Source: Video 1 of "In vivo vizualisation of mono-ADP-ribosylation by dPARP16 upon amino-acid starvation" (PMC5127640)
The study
The authors build fluorescent probes for ADP-ribosylation, a protein modification in which one (mono) or many (poly) ADP-ribose units are added to proteins, and use them in cultured Drosophila S2 cells under stress, including amino-acid starvation.

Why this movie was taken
It follows the mono-ADP-ribose probe in a single living cell rather than in fixed cells. The S2 cells stably express GFP-MAD (green): GFP joined by a linker to macrodomains 1-3 of human PARP14, which bind mono-ADP-ribose. The cell is incubated in Krebs Ringer's Bicarbonate buffer (KRB), which contains no amino acids, for up to 3 h. Single green channel, one panel, confocal microscope, 63x lens, 4x zoom; 10 z-planes 0.5 µm apart were recorded at each time; how they are displayed is not stated. The caption gives one frame every 10 min (the related figure legend says 12 min, with its first still at 50 min), so the exact time of the first frame is uncertain. No clock or scale bar is visible in the frames seen.

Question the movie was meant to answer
How is the probe distributed in a living cell during amino-acid starvation, and does its distribution change over time?

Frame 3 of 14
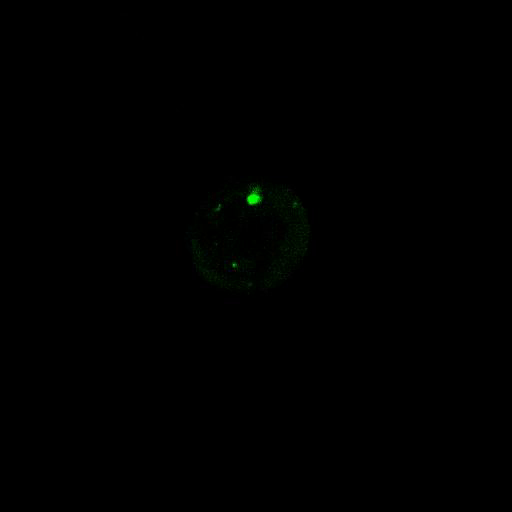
This is a single Drosophila S2 cell, a round, macrophage-like line, producing GFP-MAD. ADP-ribosyltransferases (PARPs) use NAD+ to attach ADP-ribose to target proteins, and hydrolases remove it, so the mark can rise and fall. Of the probe's three PARP14 macrodomains, the second and third bind mono-ADP-ribosylated proteins stably, while the first can remove the mark in vitro (PMC10470015). The probe should therefore concentrate where modified proteins cluster and stay dispersed where binding sites are scarce. It reports location, not which protein or enzyme is involved. KRB deprives the cell of amino acids; earlier work showed that starved S2 cells stop protein secretion and gather ER exit site components into Sec bodies (PMC4270098), so local marking of cytoplasmic proteins is plausible.

Already, the cell holds its probe very unevenly. A faint pool fills the peripheral cytoplasm around a dark interior, probably the nucleus, which this large fusion protein may not enter readily. Against that pool stand one very bright body near the cell edge, with a dimmer extension, and a few much weaker puncta elsewhere in the cytoplasm. The bright body could be a concentration of mono-ADP-ribosylated proteins, but aggregated probe or probe held in an autophagic or lysosomal compartment would look similar. Without an earlier, fed frame, I cannot say that starvation produced it; whether these foci grow, dissolve or multiply is the informative part.

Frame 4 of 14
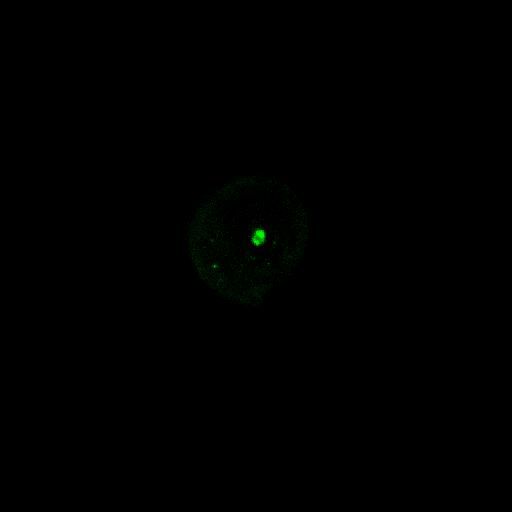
The cell keeps most of its visibly concentrated probe in one dominant body, but this body is not anchored at the periphery. Assuming it is the same one, it has moved inward by about a third of the cell's diameter in one interval, lost its dim extension and become an oval with a weaker patch inside. That texture could mean a cluster of smaller assemblies, or probe coating a vesicle-like core; a new orientation might also expose it.

Motor transport or cytoplasmic flow could carry the body inward, but this loosely rounded cell may equally have rolled or shifted in depth, since its outline and probe-poor region also changed. Because the body now occupies part of the formerly dark interior, that region cannot be treated as a fixed nuclear boundary.

Several weak puncta are no longer evident and other faint ones appear, though I cannot match them individually. The dispersed pool persists without clear depletion, so this step shows rearrangement rather than convincing new recruitment of probe to mono-ADP-ribose.

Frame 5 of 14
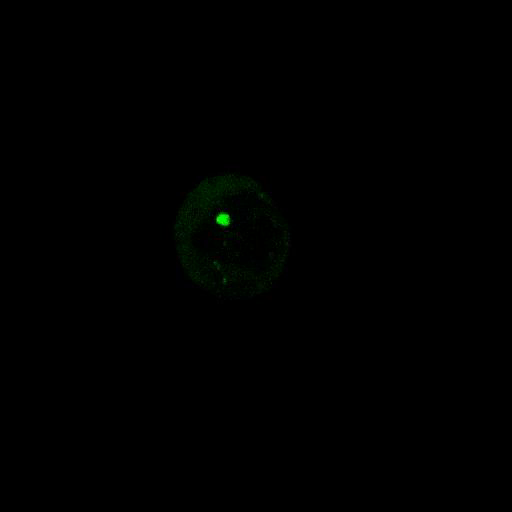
The cell still keeps its concentrated probe in one body, which is now rounder and more compact, without the weaker patch seen inside it before. Loosely clustered material may have consolidated, as the surface tension of a liquid-like condensate would favour, but a turned aggregate or vesicle could look the same, and near-saturated signal may hide internal texture. A lasting probe-coated shell is now less well supported.

The body has moved by roughly a fifth of the cell's diameter, beyond the drift of the cell itself, to lie beside the inner margin of the thick cytoplasmic crescent. Over about 10 min, slow flow or cell rolling could explain this without sustained motor transport. The rearranged crescent and puncta favour some rolling.

The dispersed pool is brighter too, by about half on average and nearly twofold in the peripheral cytoplasm. A thicker layer of cytoplasm turned into view is the simplest explanation, though more probe in the cytoplasm would look the same. With no depletion and no growth of the body, I see reorganisation rather than net recruitment to mono-ADP-ribose.

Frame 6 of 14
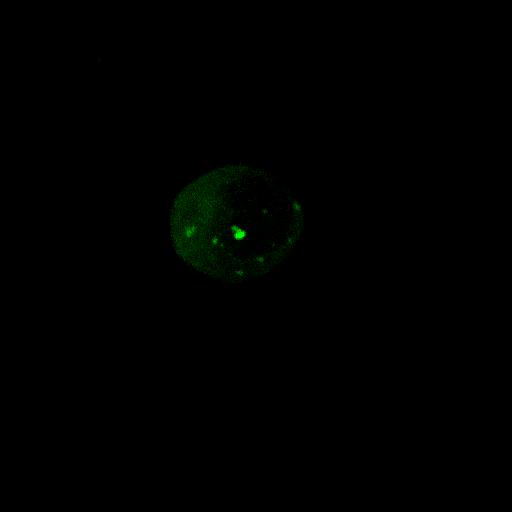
The cell now holds probe in more, clearer foci. About half a dozen weaker ones lie in the cytoplasm, including a diffuse cluster in the thick crescent and a compact punctum at its inner margin, where the last frame had only a few faint spots. This is the first step that suggests new mono-ADP-ribose clusters forming, as expected if starvation activates a PARP on cytoplasmic proteins.

The dominant body persists but has lost about a quarter of its signal, and its brightest part is about a third smaller in area and carries a dimmer lobe. That loss is similar to what the weaker foci gained, so the body may be shedding material to them; a turned or partly out-of-view body would also look smaller. The lobe may be budding off, or a smaller focus may be meeting the body. The returning extension weakens my idea that the body had consolidated.

The dispersed pool has brightened by more than half, most strongly in the crescent, so it has not visibly drained to supply the foci. The cell has also changed outline and probably rolled, bringing thicker cytoplasm and other foci into view, so their persistence will be the test.

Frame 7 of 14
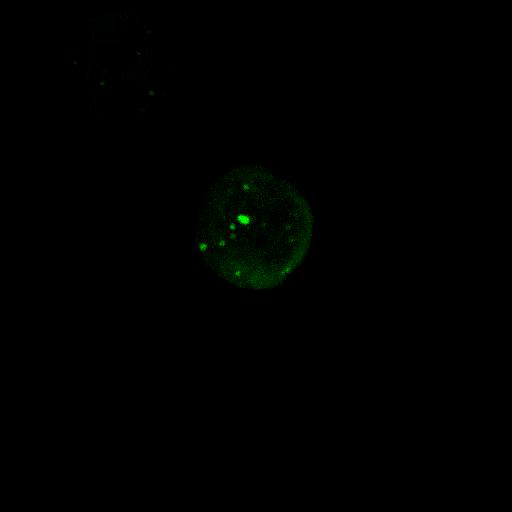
The cell still carries its probe in several foci, so the multi-focus state seen in the last frame has lasted another interval. About six weaker foci remain, and several are now rounder and crisper, as if probe were gathering onto compact assemblies. That modestly strengthens the case for new mono-ADP-ribose clusters, although I cannot match individual foci.

The dominant body has lost its lobe and is a compact oval again, while two small foci lie close beside it. The lobe may have separated as one of them, which would favour shedding over merging, but a neighbouring focus brought into view would look the same.

The thick cytoplasmic crescent now lies on a different side of the cell and the outline has shifted, so the cell has probably turned substantially. The dispersed pool is weaker where the crescent was, but still strong in its new position, which argues for reorientation rather than general depletion. Very faint puncta outside this cell probably belong to a neighbour with little probe in view.

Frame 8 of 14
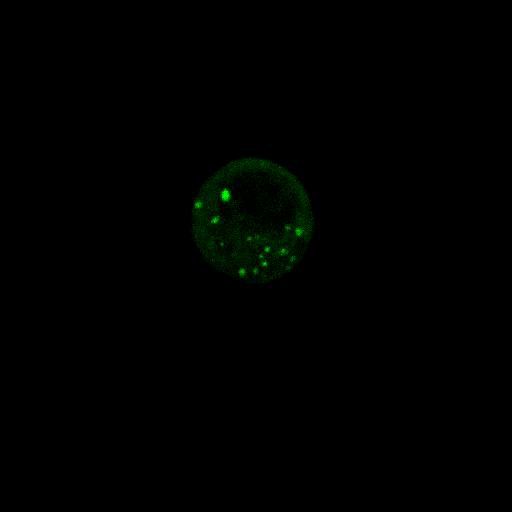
The cell now concentrates its probe in many more places: a dozen or so weaker foci, roughly twice the last count, several of them distinct and compact. This is the strongest step yet toward new mono-ADP-ribose clusters, as expected if a PARP is modifying cytoplasmic proteins at many sites. The dominant body has turned or moved outward and lost about a fifth of its signal, but all foci together carry over a third more than before, so its fragmentation cannot have supplied them all in the part of the cell in view. Nor has the dispersed pool fallen: the thick crescent has given way to a more even rim, and the average is slightly higher. The extra focal probe therefore came from a small share of a large pool or from material turned into view.

Most foci crowd the broad cytoplasm on one side of a now well-defined dark region and none lies clearly within it, which strengthens its reading as the nucleus and the foci as cytoplasmic.

The cell has evidently turned again, and ten planes span only about 4.5 µm, probably less than its depth, so a focus-rich region may have rotated into view. Autophagic compartments or probe aggregates also remain possible.

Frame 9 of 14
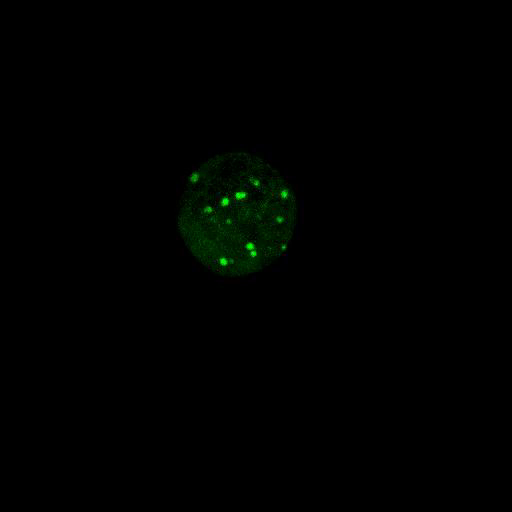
The cell has kept its many foci, still about a dozen, but now concentrates more probe in several of them: five or so approach the brightness that only the dominant body had before, while the faintest puncta are fewer. All foci together carry about half as much signal again. This looks like growth of existing assemblies rather than another wave of new ones, either as more mono-ADP-ribosylated protein and probe join them or as small foci fuse. Fusion alone would not raise the total. A bilobed focus and a touching pair would fit fusion, but also division or chance overlap.

No single body clearly dominates any more. It may have divided, or may be one of the bright foci seen from another side; I cannot match it securely.

The large dark region and its even rim have gone, and foci now spread across the middle of the cell, so the cell has probably turned or shifted in depth, showing cytoplasm above or below the nucleus. That could bring brighter foci into view. The dispersed pool is patchy but brighter by about a third overall: it has filled the cell's middle about twofold while staying level near the edge. The foci have therefore strengthened without visibly draining free probe.

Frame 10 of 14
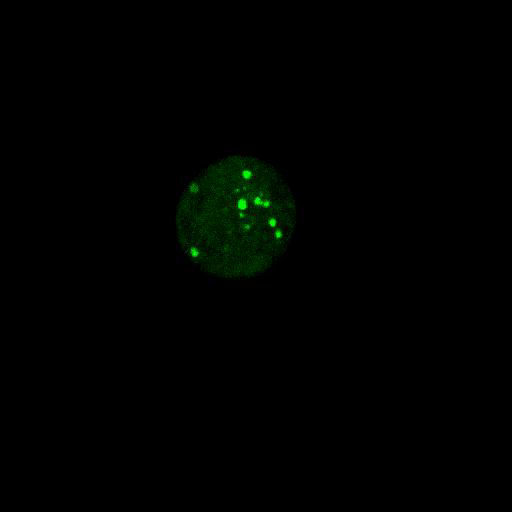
The cell has kept its probe in about a dozen foci, roughly eight of them prominent, so the number of assemblies has levelled off for two intervals while the strong concentration has lasted. That persistence supports stable clusters of mono-ADP-ribosylated protein over a brief burst, although aggregates or autophagic compartments would persist too.

One compact oval body near the middle is again the largest. It lies close to where the bilobed focus was, so two lobes may have fused and rounded up, as liquid-like assemblies can. But most of the other foci have been rearranged, and I cannot match this one securely. Two neighbouring foci are now joined by a thin bridge, and another focus near the edge is lobed; either could be fusing, dividing or merely overlapping.

The dispersed pool is more even and about a quarter brighter, while the foci together have gained little. No probe-free interior remains, although the cell is no narrower. Thicker cytoplasm beside the nucleus may now fill the view, or probe may have spread into the nuclear region; without a nuclear marker I cannot separate these. Abundant free probe alongside bright foci shows that recruitment has not exhausted it.

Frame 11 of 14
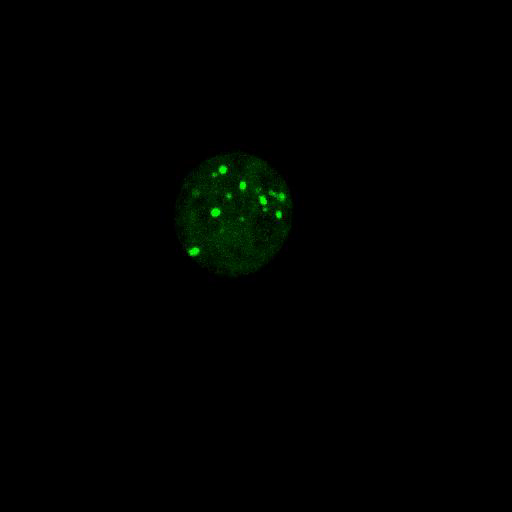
The cell keeps its probe in a stable set of assemblies, about fourteen foci with seven or so prominent, so the plateau holds for a third interval. That continues to fit lasting mono-ADP-ribose clusters better than a brief pulse that hydrolases quickly erase.

The lobed focus at the cell edge stays almost in place, making it the easiest to match. It is now a brighter, fuller oval, so its parts probably merged or gained probe rather than separated, though a depth shift could also brighten it. The bridged pair cannot be followed: it may have become one of the elongated foci, or the dimmer joined pair now near the edge.

Several other foci appear to have shifted in the same sense around the cell, as a partial turn would produce, but the nearly fixed edge focus suggests some rearrangement within the cytoplasm too. The dispersed pool remains substantial, with no clear depletion to pay for the brighter edge focus.

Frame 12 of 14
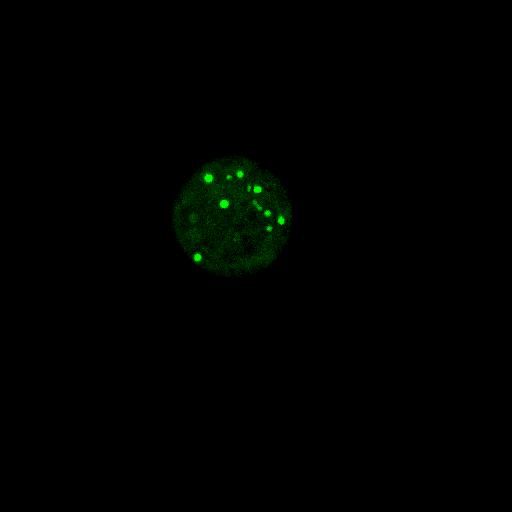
The cell is holding its probe in an established set of assemblies: about eleven clear foci, seven or so prominent, plus a few barely visible ones. The slight drop is all among faint foci, which a small depth change could hide, so I read a fourth interval of plateau rather than loss of mono-ADP-ribose.

The focus at the cell edge stays nearly in place but is now smaller and round, so the fuller oval I took for merging or gain was not lasting growth; it may have compacted or turned end-on. The large central body, if correctly matched, keeps its size while shifting only slightly. A dim elongated focus with a brighter neighbour resembles the joined pair near the edge, now with a gap between them, which would argue against fusion.

A dim, focus-free region has reappeared through the lower cell beside a cytoplasmic band, probably the nucleus turning back into view. Foci crowd its other side, again consistent with cytoplasmic assemblies. The dispersed pool looks weaker there, but this need not mean depletion.

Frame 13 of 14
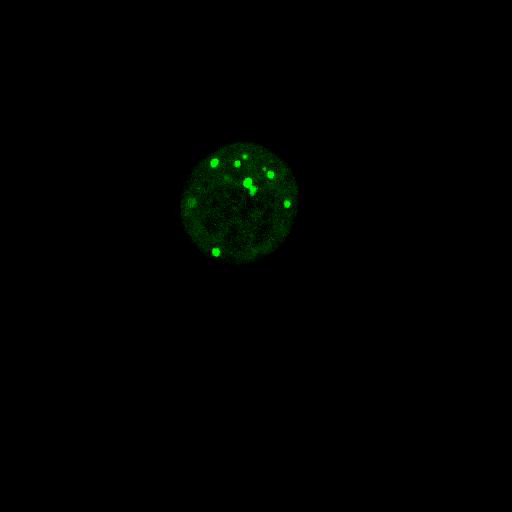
The cell now holds its probe in slightly fewer assemblies, about nine clear foci against eleven, but still seven or so prominent ones. Mono-ADP-ribose signal therefore looks maintained late in starvation, perhaps with some consolidation.

The large central body, if correctly matched, has moved by roughly a seventh of the cell's diameter beyond the drift of the cell and now touches an irregular, tailed partner. Three weaker foci that lay on that side are no longer separate, so one or more may have gathered into this partner. Contact without rounding up is not yet fusion, and overlap in depth or loss from the imaged planes could look the same.

Several foci on the far side keep their arrangement, arguing against a large whole-cell turn, yet the edge focus has slipped along the rim and the probable nucleus looks broader and more central. Some tilt is likely, which could also explain two neighbouring foci swapping brightness. The dispersed pool persists in the rim, so free probe remains available.

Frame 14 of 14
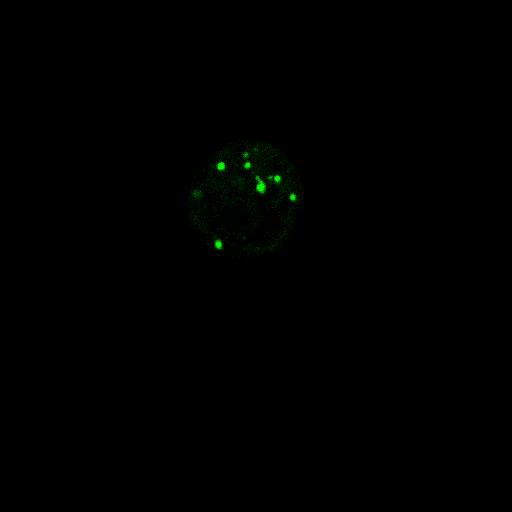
The cell ends the movie with its probe still in about nine clear foci, six of them prominent. Most outer foci can be matched, with only modest shifts and little turning, so these assemblies genuinely last through this interval.

The central pair has changed its geometry. The large body now sits about where the tailed partner should be after cell drift, and a thin neck joins it to a small focus on the opposite side. The pair may have swung around, exchanged material, or merged while a small remnant or neighbour stayed attached. Contact has persisted, but complete fusion has not been shown.

The dispersed pool has abruptly lost about 70% of its brightness, at the rim as well as inside, while the prominent foci have lost only about a tenth or so and two weaker ones over 40%. Recruitment is unlikely to account for this, because no matched foci grew, although near-saturation could hide a small gain. Gradual bleaching does not fit a single-step fall after only slow decline, and a depth shift should not leave the same sharp foci in an almost equally wide cell. Free probe may have leaked from a dying cell while the assemblies held theirs, but a changed detector or display level would look similar.

Overall, the cell went from one dominant body to several lasting foci, consistent with mono-ADP-ribose clustering during starvation, though without a fed comparison the cause stays open.

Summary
PARPs attach ADP-ribose to proteins and hydrolases remove it. GFP-MAD binds mono-ADP-ribose, so it should gather where modified proteins cluster. In this S2 cell in amino-acid-free buffer, the probe began faintly dispersed in the cytoplasm, with one very bright body and a few weak puncta (frame 3). The body moved and changed shape as the cell apparently rolled. About 30 min later there were roughly half a dozen weaker foci (frame 6), and by about 50 min a dozen or so (frame 8), while the main body lost about half its initial signal. At about 60 min several foci had become bright (frame 9). The number then stayed near 11–14 through about 90 min (frame 12), and about nine clear foci remained at the end, roughly 110 min after frame 3 (frame 14). All foci together rose nearly threefold from frame 5 to frame 11. The dispersed pool rose as well, about fivefold from frame 4 to frame 10, declined slowly, then fell abruptly by about 70% in the last frame while prominent foci barely dimmed. These times assume 10-min intervals; at 12 min they are a fifth longer. Time since starvation began is uncertain.

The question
The movie answers it partly. The probe is both dispersed in the cytoplasm and concentrated in foci, and its distribution changes from one dominant body (frames 3–5) to several foci (frames 6–8), then many bright ones that last (frames 9–14). This fits mono-ADP-ribosylated proteins gathering in stable cytoplasmic assemblies. However, it is not a simple transfer from dispersed to focal probe, since both strengthened together through frame 10. Thicker cytoplasm in view, more probe in the cell or changing display scale could raise both. New probe is less expected because starvation attenuates translation (PMC4270098). Cell rolling and limited depth could also hide or reveal foci. With one cell, no fed control and no binding-dead probe, the movie cannot show that starvation caused the change or that every focus marks mono-ADP-ribose rather than aggregated or autophagic probe.

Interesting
1. Several foci are compact and rounded, yet neighbours touch or join by a neck without clearly fusing (frames 9, 13, 14), and prominent foci keep most of their signal when the dispersed pool drops (frame 14). They could be viscous or gel-like condensates, or membrane-bound compartments that exchange probe slowly. Confidence is low, since overlap in depth mimics contact and a display change could mimic the drop. Photobleaching recovery, a membrane-integrity dye and electron microscopy would help separate these.

2. Foci lie beside the probe-poor, probably nuclear region rather than clearly within it when it is well defined (frames 8, 12–14). They may mark a cytoplasmic site. Starved S2 cells form about 7 ± 3 Sec bodies each, most cells taking 4–6 h, and stress granules and P-bodies form or enlarge in the same conditions (PMC4270098), so number alone cannot identify these foci. I am fairly confident they are cytoplasmic, but any link to these bodies is a guess. Co-imaging Sec16, FMR1, an autophagy marker and a nuclear dye would test it.

3. One bright body precedes the other foci and shrinks as they appear (frames 5–8). It could be a nucleation site that sheds material, or an aggregate present before starvation. It cannot have supplied all the later foci, whose total signal far exceeds what it lost. Confidence is low because it turns and moves in depth. The first PARP14 macrodomain can also remove mono-ADP-ribose (PMC10470015), so the probe might erase some of what it reports. Imaging from the fed state, with binding-dead and hydrolase-dead probes and PARP knockdown, then refeeding, would show whether the body depends on mono-ADP-ribose and starvation.

